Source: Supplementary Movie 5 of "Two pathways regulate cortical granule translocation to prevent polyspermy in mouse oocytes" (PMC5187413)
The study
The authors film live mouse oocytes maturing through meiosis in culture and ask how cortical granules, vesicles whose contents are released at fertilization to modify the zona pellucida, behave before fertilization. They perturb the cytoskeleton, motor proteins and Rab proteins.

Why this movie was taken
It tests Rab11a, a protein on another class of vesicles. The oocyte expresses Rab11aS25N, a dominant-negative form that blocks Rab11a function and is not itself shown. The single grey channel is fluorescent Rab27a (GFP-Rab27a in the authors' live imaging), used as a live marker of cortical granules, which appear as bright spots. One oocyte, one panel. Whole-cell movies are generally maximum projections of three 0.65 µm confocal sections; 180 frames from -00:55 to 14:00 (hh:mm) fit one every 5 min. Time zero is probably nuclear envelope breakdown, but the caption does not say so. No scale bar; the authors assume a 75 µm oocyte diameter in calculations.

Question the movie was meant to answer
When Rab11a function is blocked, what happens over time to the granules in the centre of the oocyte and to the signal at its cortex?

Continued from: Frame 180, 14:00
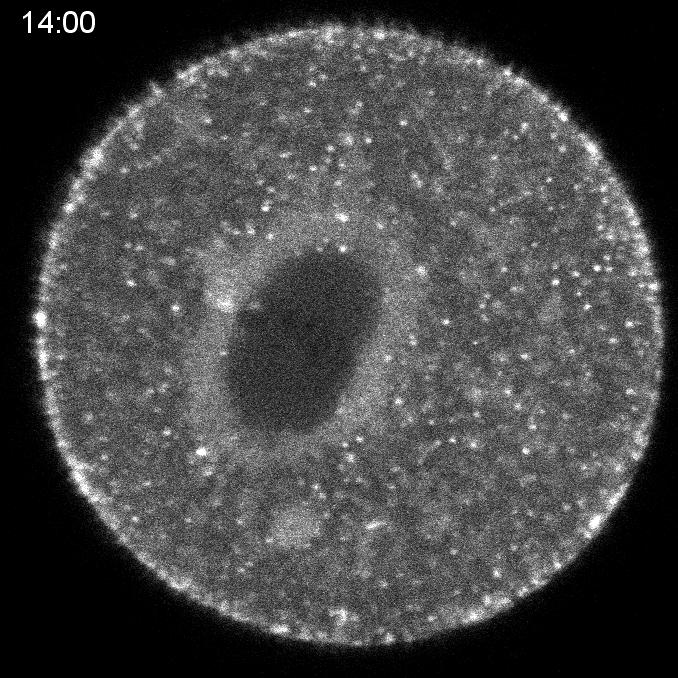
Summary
Cortical granules must collect beneath the oocyte membrane and stay unfused until fertilization. In mouse oocytes, Rab11a vesicles move outward along an actin network with myosin Vb, and the experiment tests whether granules need them. This Rab11aS25N oocyte begins (-00:55) with a punctate cortical Rab27a layer and a scattered inner pool. It resumes meiosis on its own: the nucleolus collapses between -00:10 and 00:00, and a granule-free zone, probably the spindle, forms from 00:25. By 05:35 dark, probably chromosomal material crosses its middle and stays there. The zone remains about 6 µm off-centre, near the former nucleus, with no visible anaphase or polar body by 14:00, suggesting metaphase-like delay or arrest. The interior never clears; granules become more numerous after about 07:30, and a growing share stay in place. Cortical patches form and disperse; one on the right flank creeps about 14 µm along the surface (01:25 to 09:05), lasts until about 12:05, then fades and partly reforms. Failure to clear fits lost directed transport.

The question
With Rab11a blocked, granules remain throughout the interior for 14 hours. Bright inner granules number about 100 in the imaged plane at the start, 110 to 130 through 07:30 and 210 at the end. In the study's control oocyte (Supplementary Movie 1), they fall to about a third by 03:40, then return in large numbers from about 09:00, so the first six hours are the fair comparison. The cortex keeps its punctate layer. Its excess over the cytoplasm rises about 1.6-fold by 02:30, then stays flat, against about 3-fold by 03:40 in the control. Both parts of the question are therefore answered: the centre does not empty and the cortex gains little. Limits are one oocyte per condition, thin sections and a cytoplasm that brightens by half, so rising reporter or Rab27a off granules could contribute.

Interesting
1. The spindle neither migrates nor visibly divides (05:35 to 14:00), while the control's reaches the cortex by about 05:15 and extrudes a polar body at about 10:35. The study's Fmn2-/- oocyte also keeps its spindle inside, but its myosin Va-inhibited oocyte, whose granules fill the interior, still moves it and divides. The stall may thus reflect the Rab11a-actin network rather than misplaced granules; missing anaphase could reflect checkpoint activity or culture stress. I am confident of the retained position, less of arrest. Label chromosomes and microtubules, and inhibit the checkpoint with an Mps1 inhibitor.

2. A diffuse Rab27a mantle builds around the spindle from about 05:35, reaching about 25% above the cytoplasm by 12:25, and a nearby cloud intermittently forms a ring. It may be ER, which surrounds this spindle in mouse oocytes (PMC6959240), Golgi-derived or endosomal membrane, or mislocalised overexpressed marker. I am sure of the mantle, unsure of its identity. Co-label organelles and stain endogenous Rab27a with and without Rab11aS25N.

3. Inner granules become more numerous and less mobile. About a third of the brighter ones reappear in place after five minutes at the start and over half at the end, with a fifth or less expected by chance. Weaker stirring by Rab11a vesicles and actin, or trapping in membranes, could explain it; new granules, return from the cortex or stronger labelling could raise the number. Image faster, track granules in three dimensions, photoconvert the cortical or inner pool, and label actin.

